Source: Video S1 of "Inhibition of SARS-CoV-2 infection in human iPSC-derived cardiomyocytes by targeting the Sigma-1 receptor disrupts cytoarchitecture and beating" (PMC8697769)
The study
The authors grow cardiomyocytes made from human induced pluripotent stem cells, block the Sigma-1 receptor (a chaperone of the endoplasmic reticulum) with the antagonist NE-100, and test what this does to viral infection and to the heart cells themselves.

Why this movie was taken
It is the baseline recording of the untreated control condition, one of four movies (untreated and NE-100 groups, each at baseline and 48 h) accompanying counts of beating frequency. No virus is mentioned for this test. Cells were plated at 18,000 per well in 96-well plates and used at days 30 to 40 of differentiation. The view is a single greyscale transmitted-light panel with no fluorescent marker, recorded on an Operetta high-content imaging system. The file has 91 frames; the frame interval and total duration are not stated, and no clock or scale bar is visible in the frames provided.

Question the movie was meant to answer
Before any treatment, do these cells move, where in the field, how often, and how regularly?

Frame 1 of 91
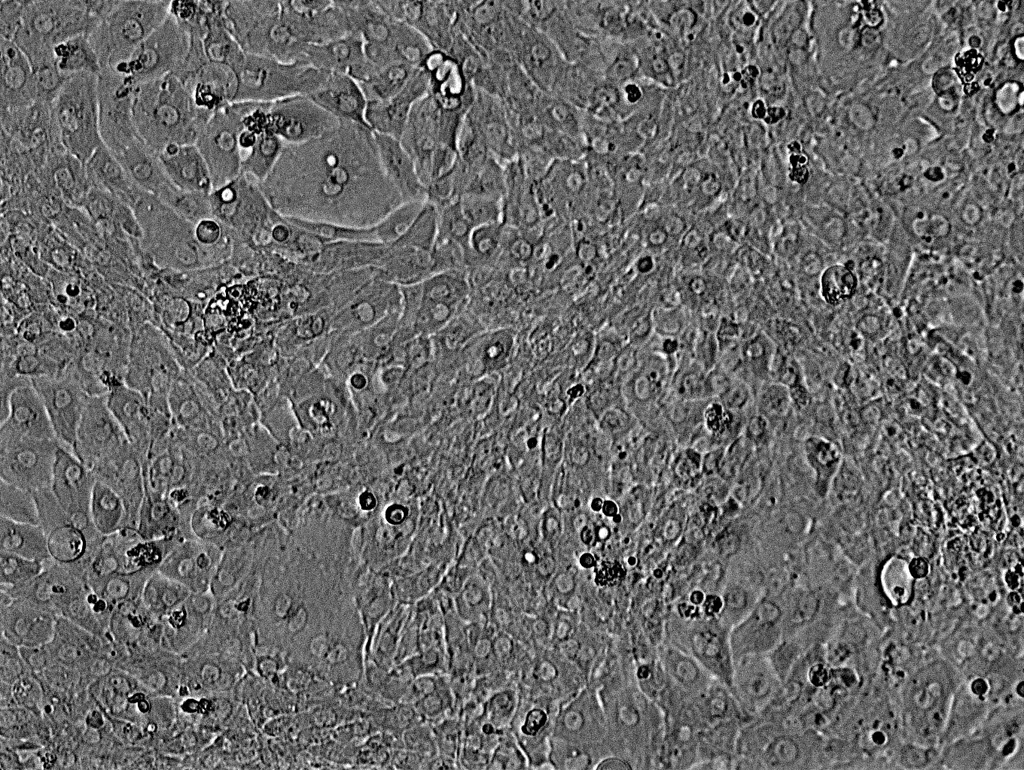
The cells form a confluent sheet of human stem-cell-derived cardiomyocytes, probably with some non-muscle cells that persist in such cultures; without a marker, shape alone cannot assign every cell. In cardiomyocytes like these, pacemaking is intrinsic: membrane currents and calcium cycling through the sarcoplasmic reticulum depolarise the cell, calcium enters and triggers further release, and myofilaments shorten until calcium is pumped away. Gap junctions can pass the impulse between neighbours, so a well-coupled sheet beats as one, whereas poorly coupled patches beat separately or stay quiet. The Sigma-1 receptor sits in the endoplasmic reticulum and is known to modulate calcium release and ion channels, which is why blocking it might alter beat rate. No drug is present here, so this recording sets the control's starting rhythm.

The sheet is attached and largely intact, with nuclei and nucleoli outlined by refraction, but it is uneven. Broad, thinly spread cells with distinct borders lie beside crowded, coarse-textured, fibrous-looking tracts, where aligned contractile cells are plausible. Dark, rounded bodies and granular clumps on the sheet are probably dead cells and debris, and may serve as passive tracers of any pull beneath them. One still cannot distinguish rest from contraction, so beating remains to be shown.

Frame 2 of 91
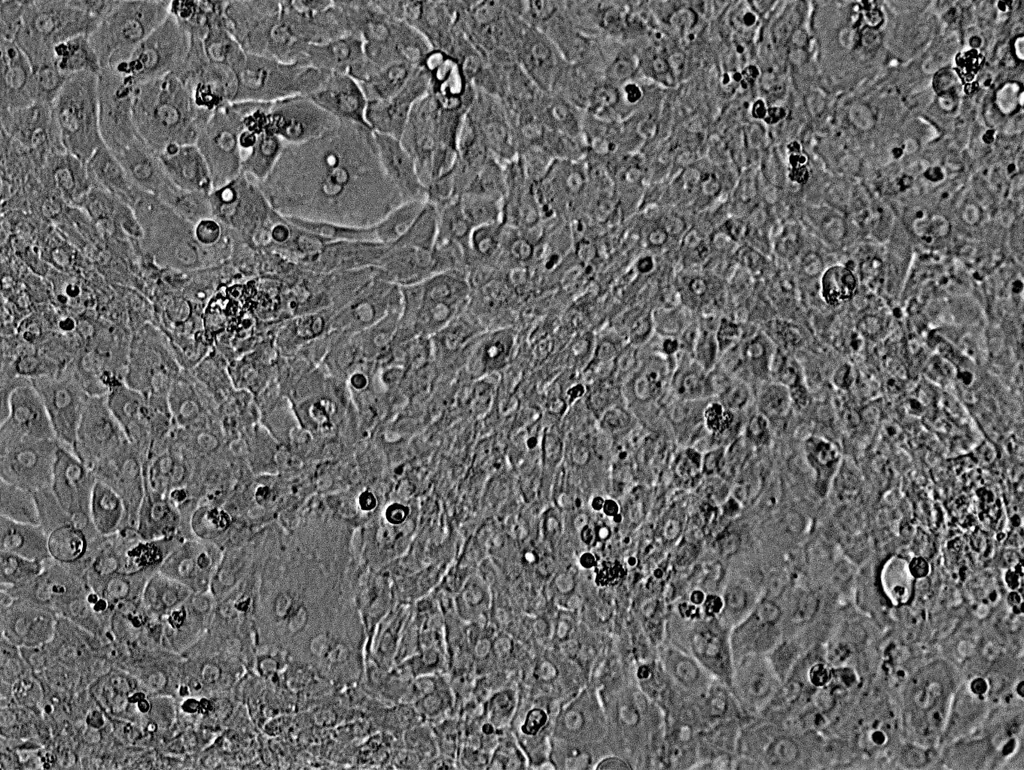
The sheet shows a faint movement that looks like weak contraction, or the remainder of a stronger one. Cells around the teardrop-shaped cell gain slightly sharper borders and shift by only about a hundredth of a cell width, too little to see without comparing the frames closely. In a contracting cardiomyocyte, calcium-activated myofilaments shorten and thicken the cell, which pulls its neighbours and alters how it refracts light; relaxation reverses both.

The movement is not confined to this patch. Smaller shifts occur across the sheet, including among the broad, thin cells on the far side, in directions that differ from place to place. A sheet whose parts pull on one another would move this way, whereas a drift of the whole culture would carry everything in one direction and a focus change alone need not displace cells.

Whether this is the start of a beat, its slow end, or a weak beat cannot be told from one frame. Only a return to the earlier arrangement, followed by repetition, would establish beating; rate and regularity cannot yet be judged.

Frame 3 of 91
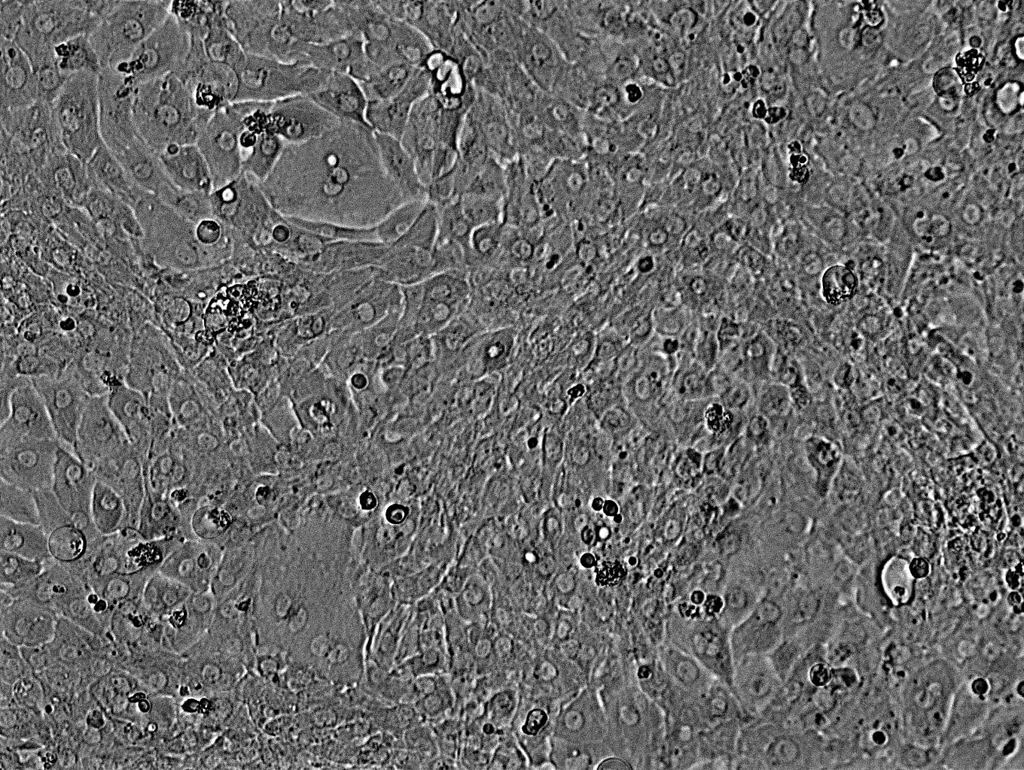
The cardiomyocyte sheet gives back most of the slight shift it made one frame earlier. Around the teardrop-shaped cell, borders lose the little sharpness they had gained, and cells there and across the field move back toward their first arrangement by a tiny fraction of a cell width. That reversal is what relaxation would produce, as calcium is pumped back into the sarcoplasmic reticulum and the stretched surroundings recoil.

The teardrop-shaped cell, the granular clump beside it and the bright rounded body nearby keep almost the same positions, so any force involved is small at this moment. The sheet is probably in or near the quiet phase of its cycle. A shift and return this faint could belong to the slow end of a beat whose main shortening fell between two exposures, or to a weak beat. With no repetition yet and no stated frame interval, neither rate nor regularity can be judged.

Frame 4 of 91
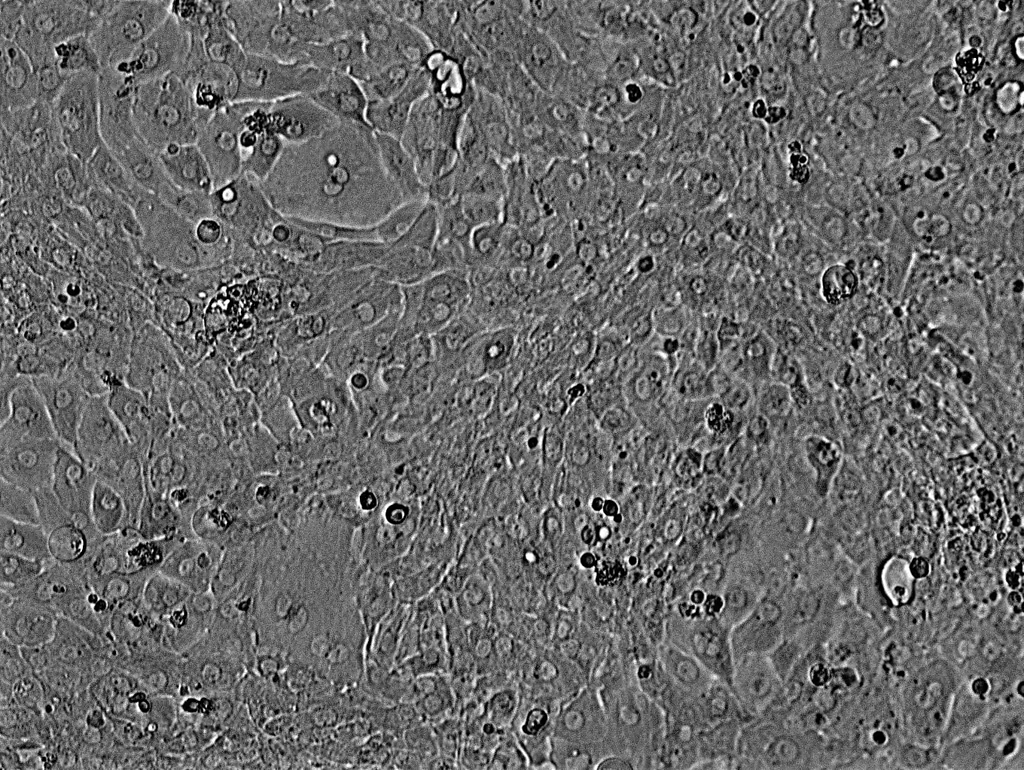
The sheet is at rest. Almost nothing moves over this interval; the nuclei, the teardrop-shaped cell and the dark bodies resting on and beside the fibrous-looking tract stay in place, and the small texture differences between aligned cells are close to frame-to-frame variation. What little movement remains continues the return begun one frame earlier, so the cells now lie close to the arrangement they had at the start.

The cardiomyocytes are probably between beats, with calcium low and myofilaments relaxed. The last slow recoil fits the end of relaxation, when remaining calcium is cleared and stretched neighbours settle. The faint shift at frame 2 has therefore come and gone within about two frames, which suits a contraction cycle, but its small size and single occurrence leave it unproven as a beat. This stillness does not show that the tract is non-contractile, because four frames of unknown spacing may cover only a fraction of one cycle.

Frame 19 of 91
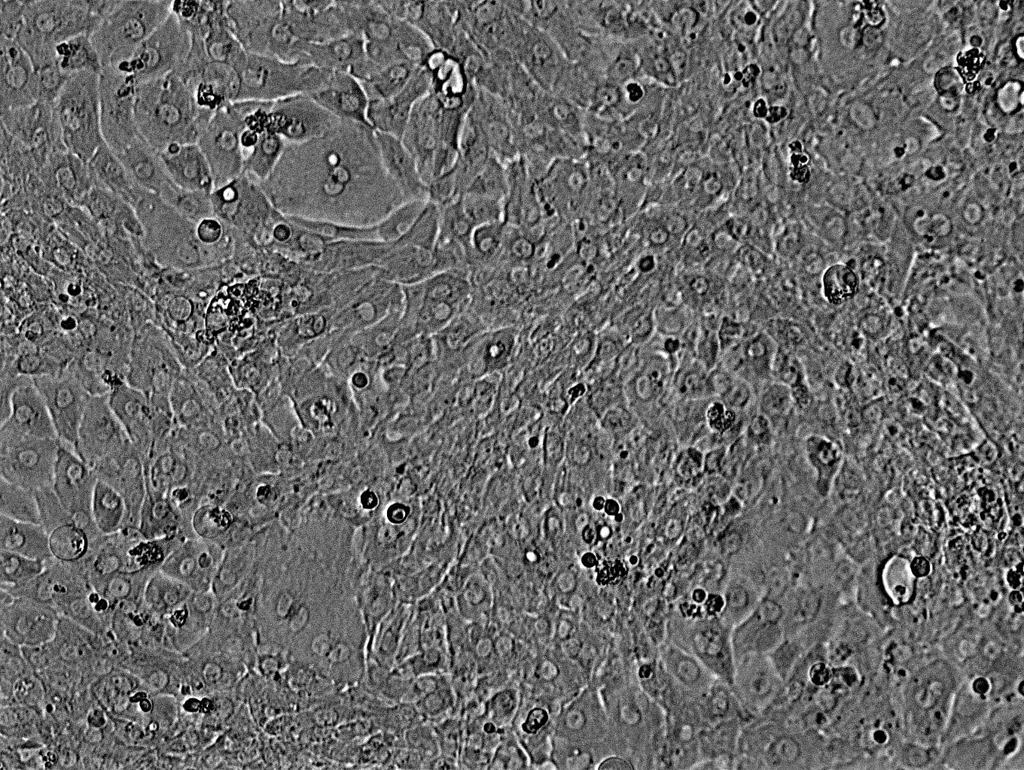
The cardiomyocyte sheet is now clearly beating, and this frame catches it relaxed just after a contraction. Strong contractions fill single frames at 15 and 18: cells in the crowded tract around the teardrop-shaped cell darken, their borders sharpen, and within one frame they fade back to the flat texture seen at frame 4. This fits calcium-triggered shortening and thickening, then relaxation as calcium is pumped out of the cytosol.

The sheet also moves. Cells above the teardrop-shaped cell are pulled toward it by up to roughly a tenth of a cell width, cells and debris below move up to meet them, and the tissue just above is stretched. Attached dead cells travel less, so adhesion limits shortening without abolishing it. Opposing movements in different places rule out a simple focus change. Both sides of the field act in the same frame, as gap-junction coupling could arrange.

Earlier the movement was faint. Small shifts in the same pattern recur at 5, 7 and 10, and at 12 the tissue around the granular clump on the far side has moved well ahead of the crowded tract. The sheet was probably beating all along, with the strongest shortening falling between exposures. Visible events are two or three frames apart; the true rate stays unknown.

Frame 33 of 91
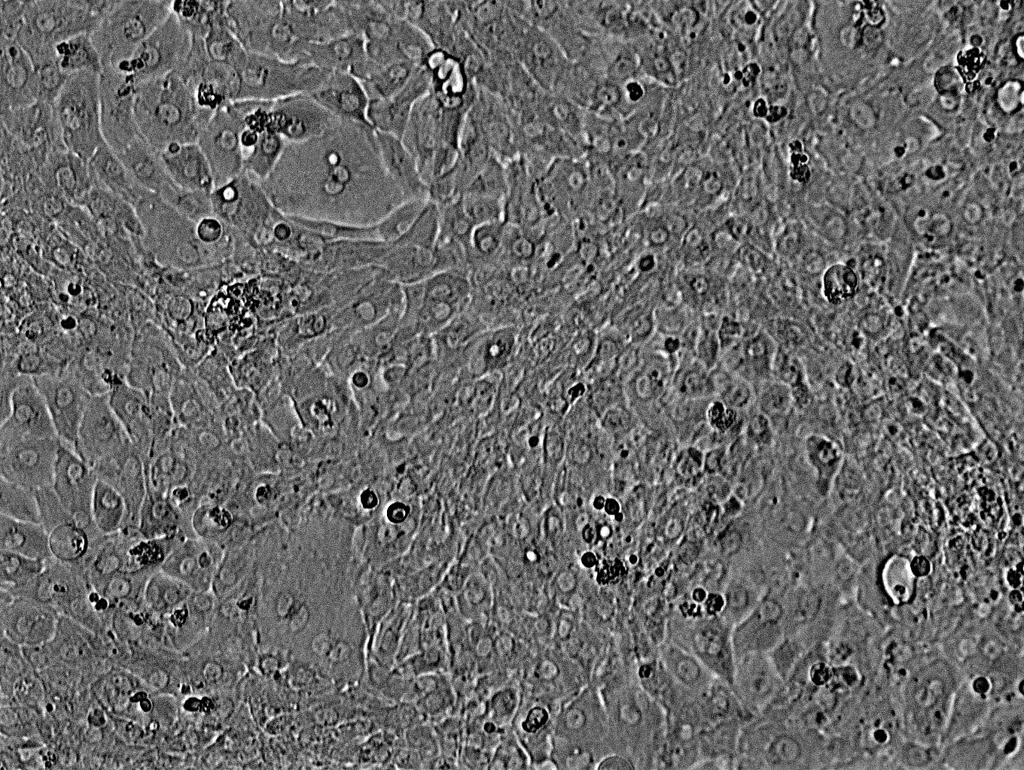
The cardiomyocytes relax here after another full contraction one frame earlier, in the same place and with the same appearance as at frame 18. Full beats fill frames 21 and 32: borders sharpen, several cells darken, and the tissue above the teardrop-shaped cell is drawn toward it before everything recoils. Probably each calcium transient shortens and thickens the same cells before calcium is pumped back into the sarcoplasmic reticulum.

Between these two beats the sheet is quieter but not silent. About a fifth of the full movement appears at frame 24 and slightly less at 27, in the full-beat pattern, as if the exposures caught only the slow end of relaxation. At 29 the pattern differs: the granular clump on the far side has begun to move while the crowded tract has scarcely started, which suggests early contraction. The sheet therefore probably kept beating, and the exposures slid from the end of one beat to the start of another.

The broad, smooth cell toward the opposite side gains oblique streaks and is pulled at frame 32. It may contract itself or be deformed by neighbours. Nuclei, borders and debris return to the frame 19 arrangement, so the sheet neither detaches nor remodels. Events are two or three frames apart.

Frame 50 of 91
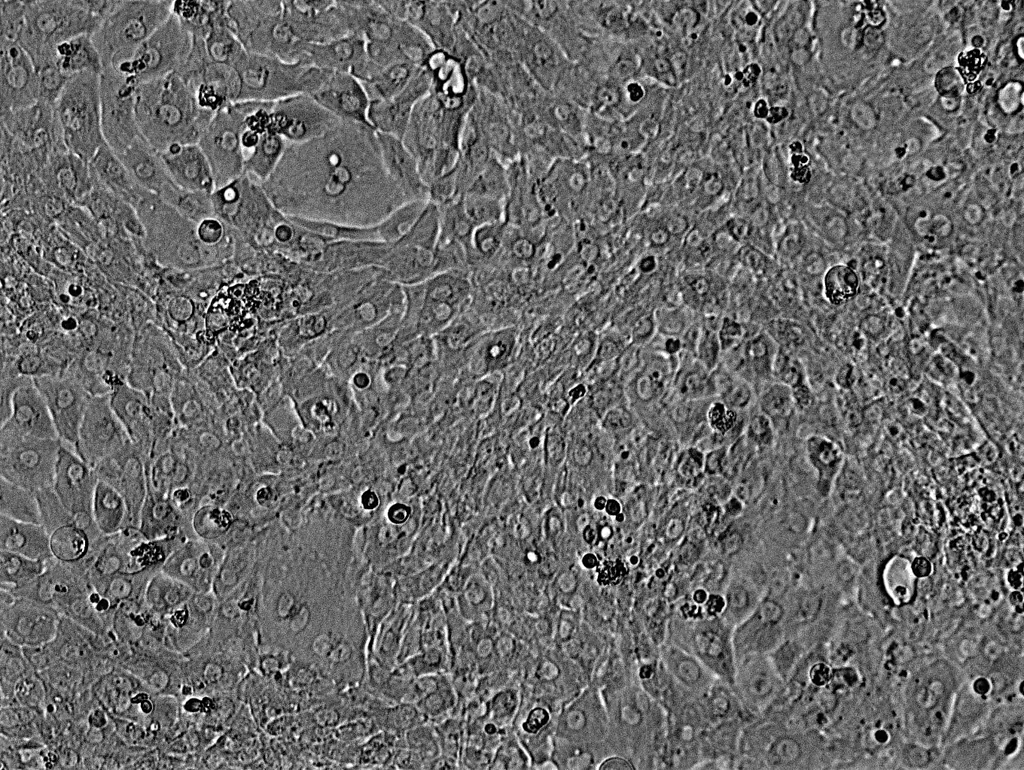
The cardiomyocyte sheet has gone through a run of four strong beats, at frames 35, 38, 41 and 44, evenly spaced three frames apart, and is now nearly at rest. In each, borders around the teardrop-shaped cell sharpen, cell bodies darken and the tissue above is pulled toward them, then the whole sheet recoils within a frame. Such equal, faithful repetition suits one coupled sheet driven by a regular pacemaker, with calcium released and cleared in full each time.

The run then fades: frame 47 shows only about a fifth of the full movement, and frame 50 still less. The crowded tract above the teardrop-shaped cell has slightly crisper borders here than at frame 33, and its cells are displaced by about an eighth of a full beat in the full-beat direction. These cells are probably in the slow end of relaxation. Weakening beats could also look like this, but the same fading followed the beat at 21 and full beats returned afterwards, so exposures sliding past the peak of each contraction are more likely.

Nuclei, neighbour contacts, broad thin cells and attached dead cells keep their arrangement, with no gap, detachment or lasting shortening, so the contractions are elastic. The pacemaker site cannot be read from this.

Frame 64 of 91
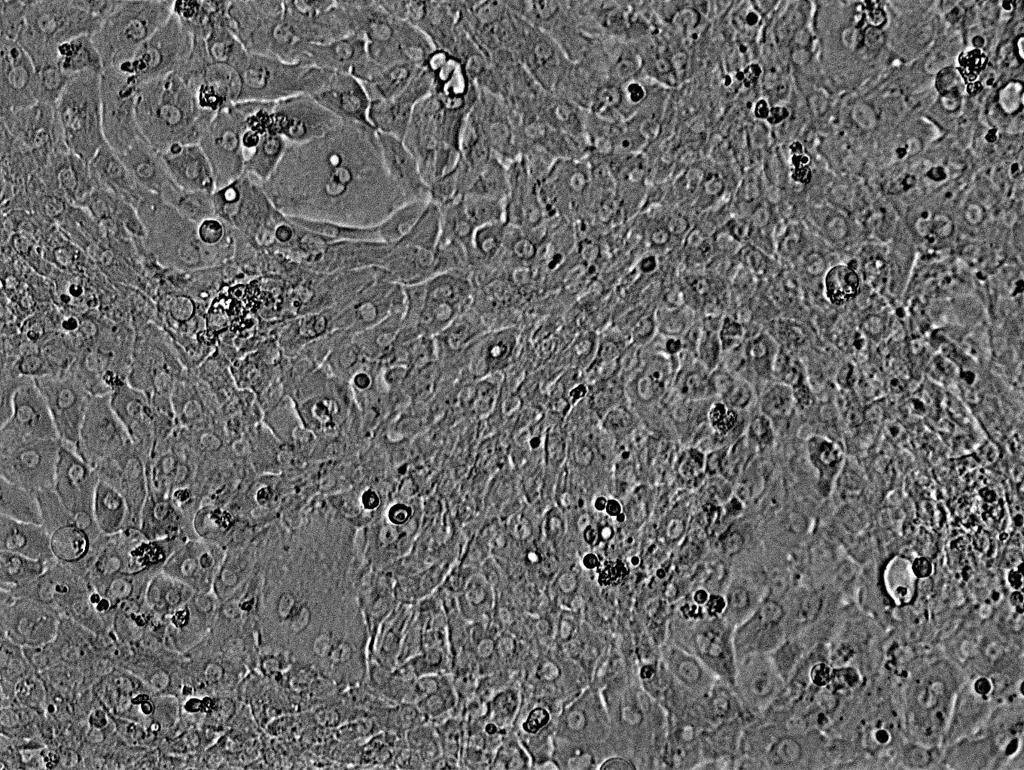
The sheet relaxes here after the latest of several beats, and this stretch contains a break in the rhythm. A faint early contraction at frame 52 precedes a full beat at 55. A half-sized event follows only two frames later, at 57, and full beats then come at 60 and 63. A beat three frames after 55 would have been expected had the earlier spacing continued, so the pacemaker probably fired early here, resetting the rhythm.

Frame 57 also shows that the sheet does not shorten everywhere at once. The tissue around the granular clump on the far side has completed its movement, the crowded tract near the teardrop-shaped cell has made only about a third of its own, and bright debris near the upper edge moves opposite to its direction in a full beat, as if stretched first. Such staggering fits regions that activate or develop force at different speeds. In other stem-cell cardiomyocyte sheets, the order of contraction need not follow the order of electrical excitation (PMC7511828).

The broad, smooth cell gains texture with the beats, and attached debris is carried with the tissue, so contraction is not a momentary focus change. Nuclei, contacts and dead cells settle back as at frame 50, showing no lasting damage or remodelling.

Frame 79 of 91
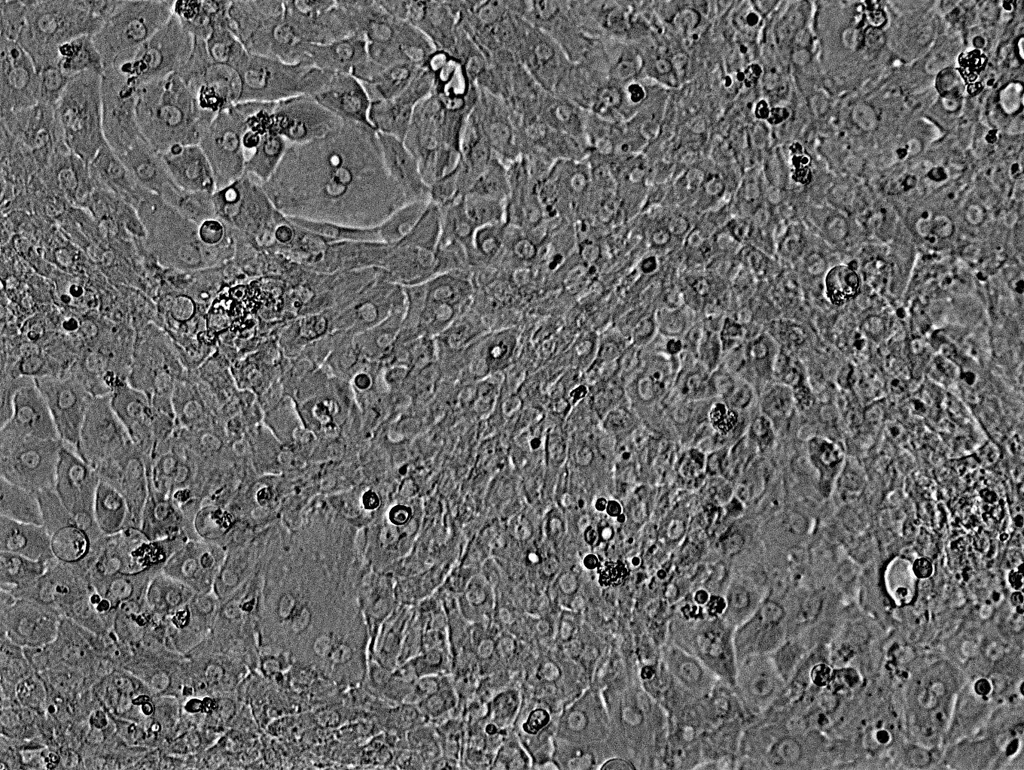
The cardiomyocyte sheet has settled into its steadiest rhythm so far and is caught relaxing one frame after a beat. Full contractions fill frames 66, 69, 72, 75 and 78, each three frames apart and of closely similar size. Around the teardrop-shaped cell, borders sharpen and cell bodies darken, then most of that contrast is gone in the next frame. This fits a brief rise in calcium that makes the myofilaments shorten and thicken the cells, followed by calcium removal; beats of such even size suggest that the calcium store refills fully between them.

Cells on both sides of the field act in each of these frames, and attached debris is carried with them and returns. The broad, smooth cell across the field shows oblique streaks only in the contracted frames. They may be folds, or fibres tensed by the cell itself or by contracting neighbours.

Nuclei and contacts match frame 64, so recurrent activity leaves no visible damage. No half-sized or faint events interrupt this stretch, so the pacemaker is regular within the resolution of the sampling. Exposures three frames apart now fall at almost the same phase of the cycle each time, which means beats in between, if any, would repeat unseen; the rate remains unknown.

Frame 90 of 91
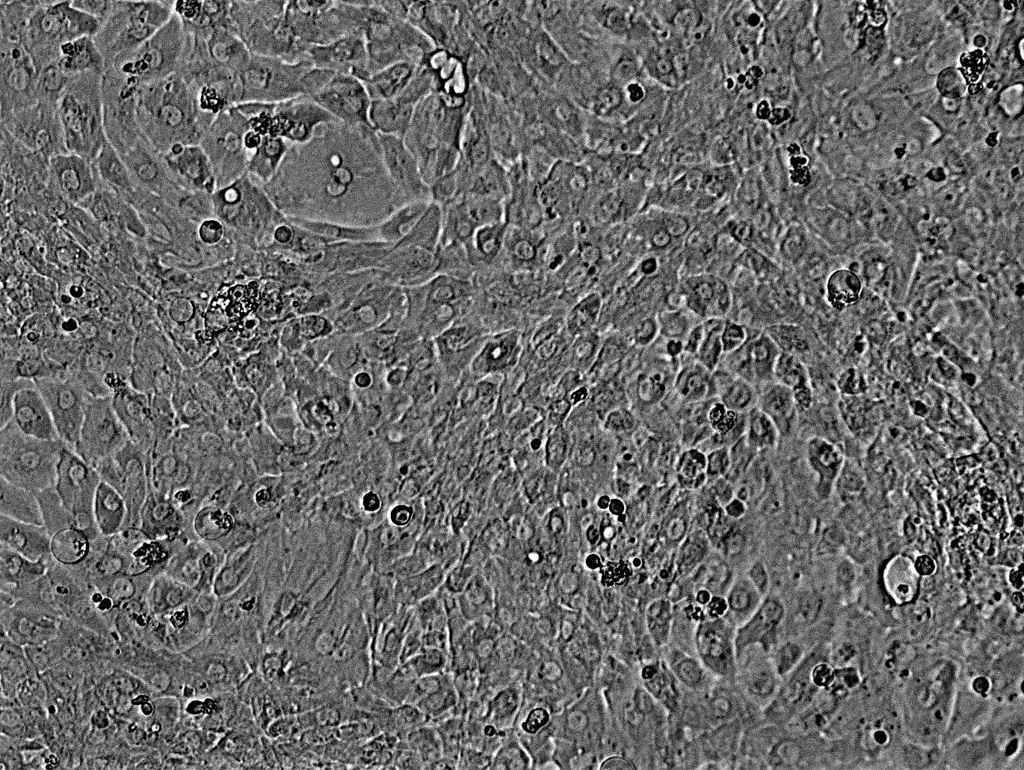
The cardiomyocyte sheet is caught in its contracted state, the fourth full beat of this stretch after those at 81, 84 and 87. Each is three frames from the last, of nearly equal size, and restores almost the same arrangement, which suits calcium-triggered shortening of the same coupled cells followed by calcium reuptake.

The wedge-shaped cell bordering the thin area below the teardrop-shaped cell becomes narrower and darker, a change of outline that focus alone would not readily produce. Tissue above the teardrop-shaped cell is drawn toward it by up to roughly a tenth of a cell width, while cells and the bright rounded body below move up, so the crowded patch shortens and its upper surroundings are stretched. The broad, smooth cell across the field is pulled and regains its oblique streaks; they run more along than across the pull, which favours tensed fibres over folds. The large polygonal cell stays nearly unchanged.

The three-frame spacing continues without interruption from frame 79, so the rhythm is regular here. Coarse sampling could hide faster beats, and without a frame interval the spacing cannot become a rate. The last frame of the file repeats this one, so relaxation from this beat is not recorded.

